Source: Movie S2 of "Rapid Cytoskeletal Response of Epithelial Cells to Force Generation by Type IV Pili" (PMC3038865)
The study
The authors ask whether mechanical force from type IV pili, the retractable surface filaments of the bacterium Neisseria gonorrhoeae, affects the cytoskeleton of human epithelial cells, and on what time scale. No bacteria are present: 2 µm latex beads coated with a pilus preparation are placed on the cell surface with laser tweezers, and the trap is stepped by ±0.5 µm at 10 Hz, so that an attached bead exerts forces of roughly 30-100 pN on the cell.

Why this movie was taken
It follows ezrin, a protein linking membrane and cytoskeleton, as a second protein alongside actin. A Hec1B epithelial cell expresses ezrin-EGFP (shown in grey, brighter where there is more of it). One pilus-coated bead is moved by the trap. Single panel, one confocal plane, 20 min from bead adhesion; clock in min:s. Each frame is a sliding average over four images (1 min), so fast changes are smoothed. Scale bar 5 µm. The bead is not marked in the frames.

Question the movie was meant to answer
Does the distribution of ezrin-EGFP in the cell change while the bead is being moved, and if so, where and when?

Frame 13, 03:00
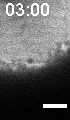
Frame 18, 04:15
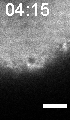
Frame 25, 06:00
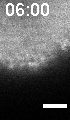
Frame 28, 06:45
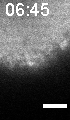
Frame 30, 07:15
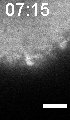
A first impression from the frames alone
One small site switches from excluding ezrin to being the strongest ezrin accumulation in the field. Seen: from about 03:00 to 05:15 a stationary, roughly 1 µm ezrin-poor spot has an ezrin strip only on its outer side. The spot refills by 06:00. A focus then appears at its outer edge (06:45), and a 2 µm mass forms within about 1 µm of the spot's centre (07:15-08:15). Established: freely diffusing cytosolic ezrin should fill a simple gap in seconds, so the spot is probably an excluded volume such as a dent, vesicle or fold. Inference: the bead may first indent the surface, and the cell may then fill the contact with cortex. The one-sided cup suggests that ezrin engages the contact asymmetrically, perhaps on the side under load or nearest the free edge. A vesicle leaving the plane followed by an unrelated ruffle remains possible.

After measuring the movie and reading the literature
Bead first leaves a hole, then fills
In the ezrin cell and in the one actin cell filmed, a dark hole about 1 µm wide lies within the footprint of a pulled, pilus-coated bead for some minutes before bright protein fills it, and in the ezrin cell the paper's early rise in signal is mostly produced by the moving cell edge.

Three tests this finding needs cannot be run here: a z-stack to show a dent, a no-force control movie, and a marked pulling axis. What follows rests on two cells, one per protein.

A cell touched by a sticky bead may be dented by it and later build cortex at the contact. The first reader saw one site turn from ezrin-poor to the brightest ezrin in view. That is real. A 1.15 µm hole deepens to about 3 min (core 0.96 to 0.65 of interior), is gone by about 6 min and reads 1.22 at 7:30. None of 1,205 overlapping interior positions is as dark (0.58 against 0.79). A patch forms 0.6-0.7 µm from its centre.

Fig. 3A shows the bead on the early hole and within 0.6 µm of the later one. In the actin movie a 1.1 µm hole also lies inside the bead footprint, is flanked, then ringed by actin, and fills: 2 of 2 cells. Against this, the actin hole appears only at 2-3 min and is no deeper than other texture in that cell.

Exclusion by the bead or its dent, followed by cortex, is the best explanation but is inferred. Focus or contraction alone fails: at matched cell area, late cores are brighter than hole-phase cores in 164/164 ezrin and 76/76 actin frame pairs, though neighbouring frames are not independent. Filling still coincides with margin retraction in both, so the bead may have been lifted. The loaded-side cup is not supported: the ezrin strip is weak and follows the margin.

The paper says ezrin accumulates immediately, from an intensity averaged over 2 µm radius and divided by a local blur. In this ezrin cell my recomputed value reaches 1.23 at 4 min, but only 1.03 when the blur counts cell pixels alone, at three thresholds; raw/interior is 1.01. So in 1 of 2 cells the early rise is mostly margin geometry. The actin rise survives masking (1.26-1.40). The paper's averages with controls are not overturned; they also show ezrin rising somewhat under force without pili (1.14).

The paper prints hole and patch but does not mention the hole. The nearest known result is bead voids later enveloped in fixed fibroblasts (PMC7835802). What is left as new is the live ezrin sequence at a pulled pilus bead and the normalisation effect in one example: a modest new case of a known kind.

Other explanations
(1) Passing vesicle/vacuole then an unrelated ruffle, about 18%. FOR: other dark spots occur in both cells and in Fig. 4C; the actin hole appears only after 2 min and is not unusually deep. AGAINST: both holes lie inside the bead footprint and both are filled by the brightest local structure; the ezrin hole is deeper than anything in the interior.
(2) Focus drift or contraction alone, about 10%. FOR: ezrin core and cell area correlate, r = -0.46; filling coincides with retraction in both. AGAINST: 164/164 and 76/76 area-matched pairs; the actin correlation has the opposite sign (r = 0.30), and its hole appears while the margin expands.
(3) Optical shadow by the bead, about 10%, overlapping with exclusion. AGAINST: a fixed shadow should not deepen over 2-3 min and vanish.
(4) Active local loss of ezrin from the cortex, about 5%. AGAINST: actin shows a gap too; exclusion is simpler. Not testable without a volume marker.
(5) Trap heating/bleaching, about 1%: interior falls only a few per cent and bleaching does not turn into a patch.

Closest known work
NEAREST: PMC7835802 (opened by passages): 2 µm latex beads on fibroblasts leave 'a void' of actin, tubulin or vimentin, later enveloped. Same: bead-sized void then envelopment. Differs: fixed cells from 15 min, no pili, ezrin or force. Left as new: the live minute-scale sequence of hole then patch for ezrin at one pulled pilus bead, and the normalisation effect.
PMC3038865 (opened, source): same data; reports net accumulation, not the hole.
PMC3556026 (opened by passages): trapped fibronectin beads; vinculin-GFP circle around the bead in about 50% of cells; no fill-in in the passages read.
PMC8668114 (opened by passages): ezrin and F-actin enriched under gonococci at 6 h in fixed non-polarised cells.
PMC6202395 (opened by passages): membrane wetting along meningococcal pili, ezrin as marker; hours scale.
PMC13458072 (opened by passages): actin reorganisation by meningococci; no ezrin timing in passages found.
Eight searches (22-24, 28, 29, 33, 34, 37) gave no ezrin hole-to-patch report.

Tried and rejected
Gaussian fits of the hole were ill-conditioned and the actin centre came out wrong; replaced by radial profiles and sectors recomputed. Claim that the hole is present from adhesion in both cells: rejected for actin. Depth as evidence in actin: rejected. Focus drift as sole cause: rejected by area-matched pairs. One-sided loaded cup: not supported in ezrin, axis unknown. Discs elsewhere along the ezrin margin do not show the Ir rise (0.8-1.06 to frame 17), since there the margin retreats into the disc; the margin-masked Ir is therefore the decisive test, but it cannot say whether the bead held the margin in place. Synthetic Ir depends on threshold: ezrin 1.10-1.20 at frames 17-21, actin 0.92-1.25 over the same frames. Control stills too sparse and noisy.

